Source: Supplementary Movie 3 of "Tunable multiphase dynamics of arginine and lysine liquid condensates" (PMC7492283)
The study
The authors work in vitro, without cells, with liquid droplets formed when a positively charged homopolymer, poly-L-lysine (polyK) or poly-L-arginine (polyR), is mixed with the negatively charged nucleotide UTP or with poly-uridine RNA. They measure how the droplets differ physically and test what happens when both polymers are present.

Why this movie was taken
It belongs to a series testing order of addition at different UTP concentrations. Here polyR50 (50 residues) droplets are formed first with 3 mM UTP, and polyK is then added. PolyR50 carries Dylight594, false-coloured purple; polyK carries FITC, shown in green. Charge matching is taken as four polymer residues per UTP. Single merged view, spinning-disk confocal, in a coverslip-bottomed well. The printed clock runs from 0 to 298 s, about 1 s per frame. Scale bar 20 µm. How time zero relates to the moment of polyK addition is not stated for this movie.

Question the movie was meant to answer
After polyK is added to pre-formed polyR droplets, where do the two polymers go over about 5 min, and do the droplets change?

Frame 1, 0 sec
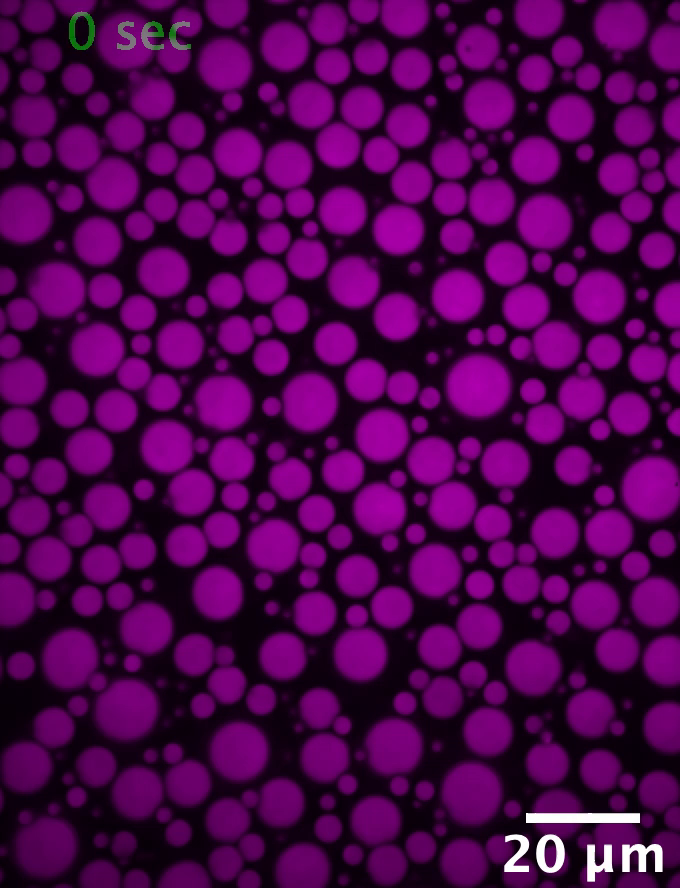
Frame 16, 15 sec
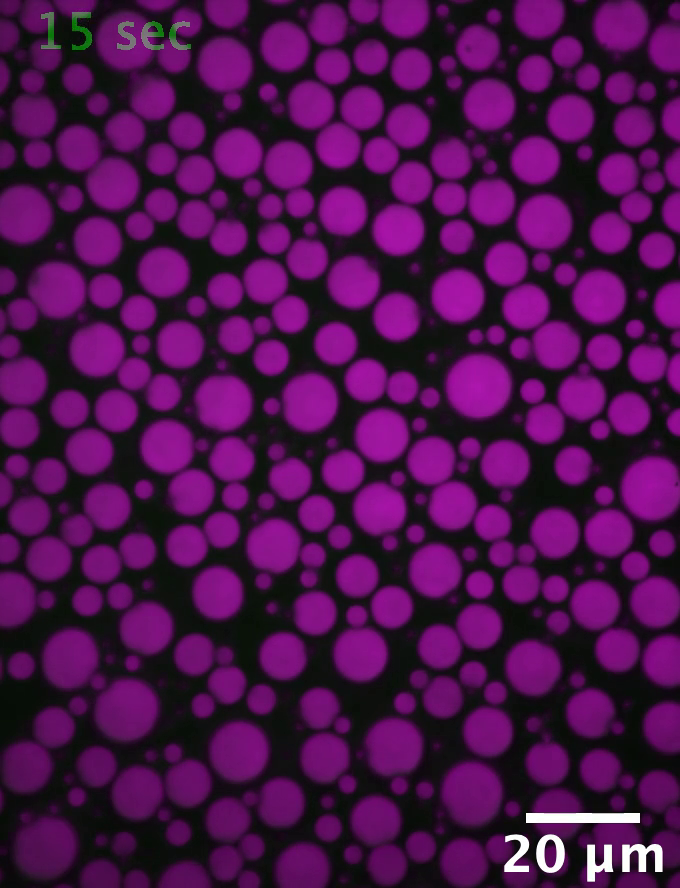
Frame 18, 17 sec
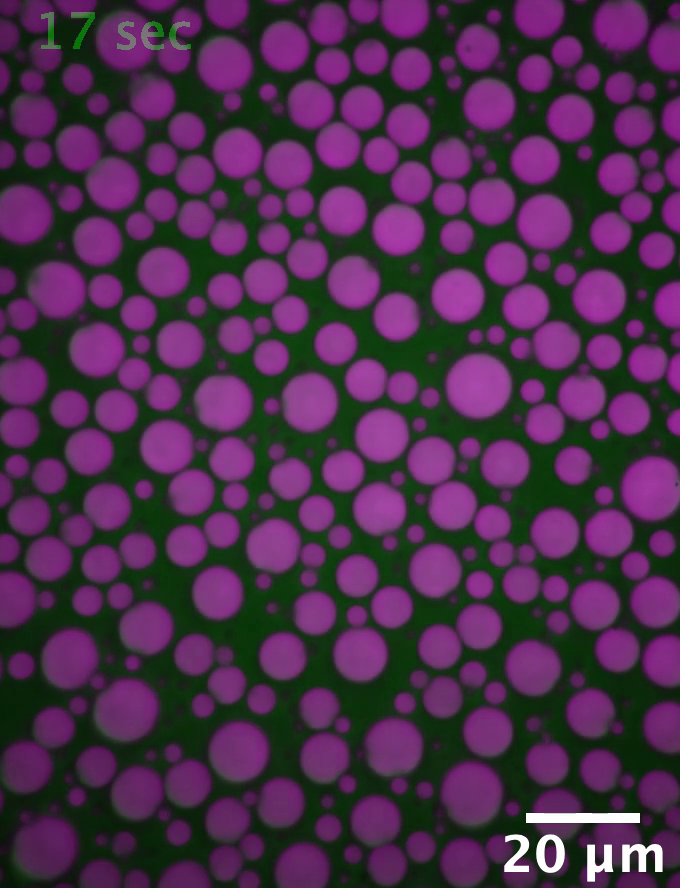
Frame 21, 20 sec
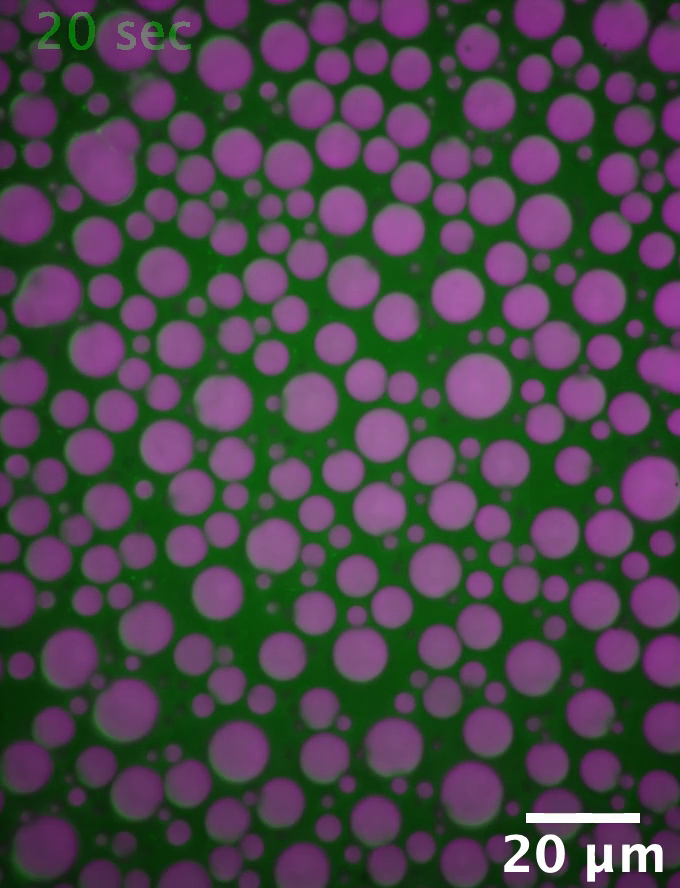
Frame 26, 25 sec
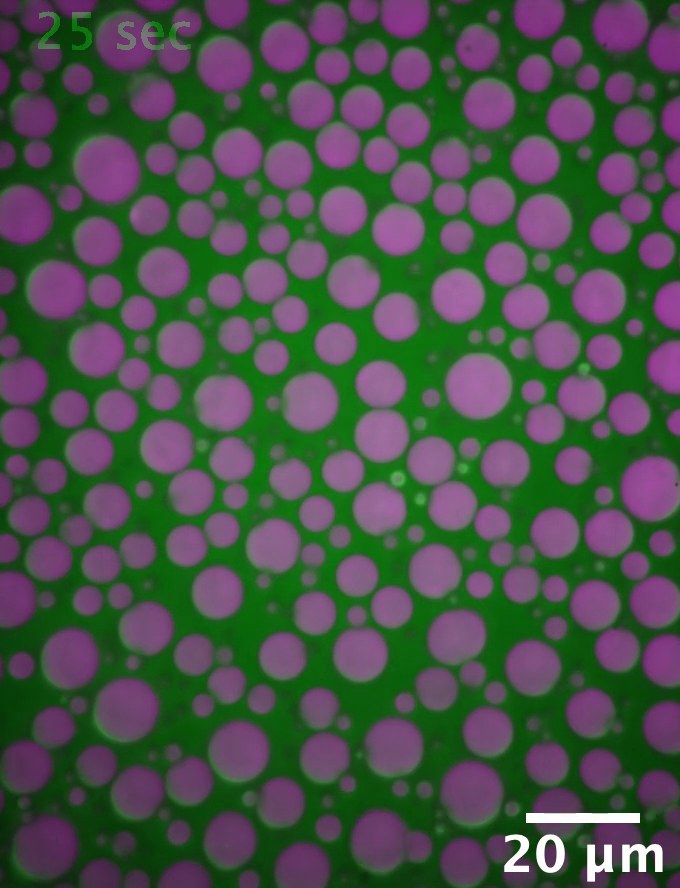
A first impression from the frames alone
PolyK condenses as a short-lived shell or cap on small polyR droplets, then leaves within seconds. Seen in frames and recorded in the notes: FITC rims and caps rise from about 10 sites at 20 s to about 90 at 22-23 s, and all are gone by about 28 s while FITC in solution is still rising. Established knowledge: polyK/UTP is a coacervate that can wet an arginine-rich core, and excess polycation can dissolve a coacervate (re-entrant behaviour). Inference: the rising polyK passes through a charge ratio that allows a second phase, then overshoots it; alternatively a brief local UTP excess at the droplet edge is used up or recaptured by polyR. The background frames the outcome as an endpoint and does not mention a seconds-long core-shell intermediate.

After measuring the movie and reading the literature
Lysine coat briefly wraps arginine droplets, then vanishes
When poly-lysine reaches ready-made poly-arginine droplets, it condenses as bright coats around many of them for a few seconds and then disappears again although more poly-lysine is still arriving, and some of the droplets merge during that same short period.

What could not be tested comes first: UTP is invisible here, there are no z-stacks or other dye, each UTP level has one movie, and polyK delivery was not controlled. The coat is seen; its cause is inferred.

Poly-lysine (polyK) added to finished poly-arginine (polyR) droplets does something the paper's account leaves out. The paper says that at first nothing changes, and its only figure of this order of addition shows 1 h and 24 h. In the 3 mM movie, about six seconds after polyK reaches the field, bright coats form around droplets, and they are gone about five seconds later. At the peak 73 of 98 followed droplets under 5 um carried one; by frame 27 none did, while dissolved polyK was still rising. Larger droplets are coated too, plainly at 4 mM.

Transient coats occur in 3 of 3 movies at 1.5, 3 and 4 mM UTP, for about 1-2, 5 and 7-8 seconds; in the one 15 mM movie polyK coats and lobes persist. Specks of polyK liquid appear in solution with the coats, so a second liquid is condensing and wetting polyR.

The best account is a passage through the range of polyK-to-free-UTP ratios that allows a polyK liquid. Coats begin at a lower fraction of final polyK with more UTP, and premixed 3 mM samples keep coats at 5 min, so the loss looks local. Several measurements oppose the simple overshoot version. Coats end at a lower, not higher, fraction of final polyK at 4 mM. The green inside/outside ratio crosses one at 3 and 4 mM but not at 1.5 mM. Coats do not return when dissolved green falls back. Loss of free UTP, or uncalibrated and bleaching FITC, could explain these. Slower polyK arrival at higher UTP confounds lifetime, and timing drifts across the field in two of three movies.

Merging may be a consequence. An automatic detector places 19 of 27 polyR mergers in the coat windows. But raw change sites lag the coats at 1.5 mM and continue after them at 4 mM, some detections are doubtful, and merging pairs rarely show an obvious coat between them. This is a timing association only.

Transient multiphase droplets are known where enzyme chemistry sweeps through charge balance (PMC8179374) and where fuel chemistry does so (PMC9828839). What remains new is a seconds-long coat on plain polymer addition in this system, absent from the source and from eight searches: a new case of a known kind. Decisive tests are labelled UTP, z-stacks, and fixed-rate polyK delivery across UTP levels.

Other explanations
1) Free UTP used up, diluted by incoming polyK solution, or recaptured by polyR, versus polyK overshoot: both change the same ratio; about 50:50 within the explanation above. Points (a) and (c) favour UTP loss; the polyR cores give no clean answer. 
2) Pure mixing-front effect as sole cause: about 20%. For: peak time drifts down the field (Spearman with y 0.41 at 3 mM and 0.68 at 4 mM; absent at 1.5 mM, 0.09), and arrival speed differs. Against: dissolved green rises smoothly, and coats persist at 15 mM. 
3) Optical halo, focus or display artefact: about 3%. A lasting halo exists on 8-20 um droplets at 4 mM, but the punctate rims are transient and come with specks. 
4) Coats move out of the focal plane: about 7%. No z-stacks; rims vanish from droplets that stay in place, and the paper's 1 h image at 3 mM shows at most faint polyK. 
5) FITC-specific effect: about 5%, untestable here.

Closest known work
Nearest: PMC8179374 (passages opened): an enzyme-driven pH fall takes a coacervate through near charge stoichiometry and gives transient multiphase droplets with ATP/polylysine. Same: a second liquid that exists only while conditions pass through a window. Different: enzyme and pH driven, other polymers. Left as new: it happens on plain polymer addition in polyR/polyK/UTP, in seconds, with an episode length that ranks with UTP. 
PMC9828839 (passages opened): chemical fuel makes an RNA shell appear and then be lost around a pSS core; the shell swells and detaches. 
PMC12232295 (passages opened): same UTP/polylysine/oligoarginine trio, nested droplets from pre-formed coacervates; no such transient in the passages read. 
PMC7492283 (source, opened): lasting coats and re-condensation over hours only. 
Eight searches (checks without the non-search call, and) gave no report of this transient; abstract-level search cannot exclude one.

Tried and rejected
Stage jolt as cause: unlikely; it precedes the rims by about 6 frames at 1.5 mM, 12 at 3 mM and 20 at 4 mM. A later jolt at 1.5 mM (frame 43) gives no rims. Saturation and repeated frames: rejected. 'Only the smallest droplets': rejected. 
General rule 'rims occur as the inside/outside ratio crosses 1': failed at 1.5 mM, withdrawn. 
'Merging burst coincides with coats in all three movies': narrowed. By raw abrupt-change sites it lags the rims at 1.5 mM (3, 8, 14, 12, 4, 3 sites in frames 14-19, rims peak at frame 15) and goes on at 4 mM long after the rims (up to 3 per frame, frames 51-59 and later); at 3 mM it has sites from frame 19 and up to 4 per frame in frames 27-32. Two of nine 3 mM mergers were assigned to frame 19, before most rims. 
PolyR loss from small cores: inconclusive; 0.82 across the rims versus 0.86 over an earlier interval. Centre-to-edge order: none at 3 mM (rho -0.07), present at 4 mM (-0.38).

